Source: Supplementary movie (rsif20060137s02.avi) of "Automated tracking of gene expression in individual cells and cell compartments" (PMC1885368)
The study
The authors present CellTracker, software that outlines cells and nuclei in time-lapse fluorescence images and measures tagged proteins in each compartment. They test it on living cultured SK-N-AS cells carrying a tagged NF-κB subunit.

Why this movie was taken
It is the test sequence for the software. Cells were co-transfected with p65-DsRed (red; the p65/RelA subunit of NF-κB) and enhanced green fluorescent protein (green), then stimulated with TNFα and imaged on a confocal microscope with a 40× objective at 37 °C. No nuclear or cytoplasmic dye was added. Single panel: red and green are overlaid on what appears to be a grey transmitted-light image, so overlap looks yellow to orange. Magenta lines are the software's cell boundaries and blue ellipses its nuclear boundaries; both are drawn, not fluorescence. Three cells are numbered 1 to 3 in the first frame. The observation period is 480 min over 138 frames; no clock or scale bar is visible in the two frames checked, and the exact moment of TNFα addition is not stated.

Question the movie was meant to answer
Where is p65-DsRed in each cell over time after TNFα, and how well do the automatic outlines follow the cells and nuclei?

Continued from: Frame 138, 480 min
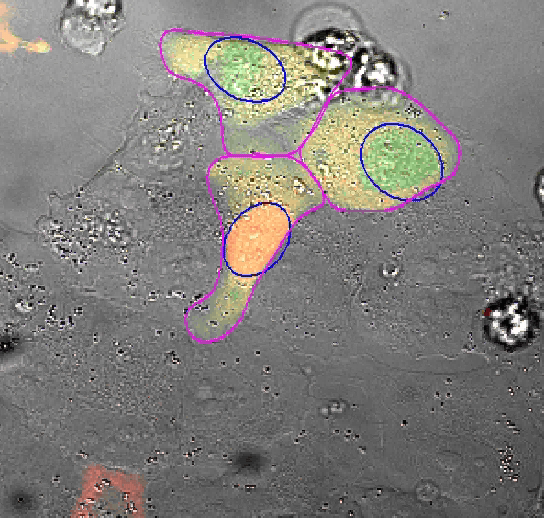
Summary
TNFα makes these cells release NF-κB from the cytoplasm into the nucleus, and feedback can then send it back. At 0 to 4 min, p65-DsRed is cytoplasmic in all three cells. It enters the nuclei from 7 min, peaks in cells 1 and 2 near 14 min, and clears from the cytoplasm of cell 3, the richest in p65, by 14 to 20 min. EGFP stays in both compartments, so p65 moves selectively. From other work, IKK triggers IκBα destruction, exposing p65's import signal; p65 then induces new IκBα, which exports it.

Cells 1 and 2 fit this loop and keep cycling. Export begins by 21 to 25 min and is nearly complete by 42 to 46 min. Small nuclear pulses follow, peaking near 90, 145, 224, 292, 355 and 420 min in cell 1, and near 98, 182, 268, 346 and 420 min in cell 2. Cell 2 shrinks from about 40% of its first pulse to 10 to 15%; cell 1 varies between about 15 and 35%. Most p65 stays cytoplasmic between pulses. Cell 3 keeps its nucleus loaded throughout, but its cytoplasm slowly gains p65 after about 230 min. Meanwhile the cells extend, retract and move, carrying their nuclei with them.

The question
The movie answers the location question clearly for large shifts and only partly in amount. p65 is cytoplasmic at 0 min and mainly nuclear at 14 min in all three cells. After 46 min it is mainly cytoplasmic in cells 1 and 2, with brief partial returns to the nucleus, and still nuclear in cell 3. Background and EGFP changes distort appearance, and cell 3's nuclear p65 is at the display ceiling from 11 min, so its gains and losses cannot be followed.

The outlines follow each cell's identity throughout, with local errors. The ellipse misses part of cell 3's nucleus at 21 min, cell 2's boundary cuts into its nuclear ellipse at 179 and 480 min, and cell 1's ellipse includes cytoplasm at 480 min. Compartment totals would be biased there.

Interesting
First, cells 1 and 2 oscillate out of step. Cell 2's early peaks lie about 84 min apart, within the 80 to 140 min periods published for single SK-N-AS cells (PMC4935804); cell 1's spacing, roughly 55 to 80 min, is mostly shorter. I am confident of cell 2's second pulse and of cell 1's at 145 and 355 min, where nucleoli stay dark within p65-filled nucleoplasm; the weakest rises need confirmation. Imaging tagged IκBα together with p65 would test whether its loss precedes each entry.

Second, cell 3 never clears its nucleus. High p65 alone is an incomplete explanation, because the p65-rich edge cell has a p65-poor nucleus late on, although its early response was not seen. Cell 3's nucleoli, p65-poor until about 220 min, reach the display ceiling by about 240 min while its cytoplasm also gains p65. This fits rising p65 or a thicker nucleus, and needs no entry into nucleoli. Its IκBα feedback or export may be impaired. I am confident of the retention, not its cause. Unsaturated z-stacks, a p65 dose series and a CRM1 inhibitor could test this.

Third, cell 3's nucleus turns repeatedly: by about a quarter circle between 140 and 225 min, and again between 329 and 392 min, with partial reversals after each. Cytoskeletal forces are likely. I am fairly sure of the turning. Inhibiting myosin, microtubules or nuclear-cytoskeletal linkers would test the mechanism and whether it affects p65 retention.

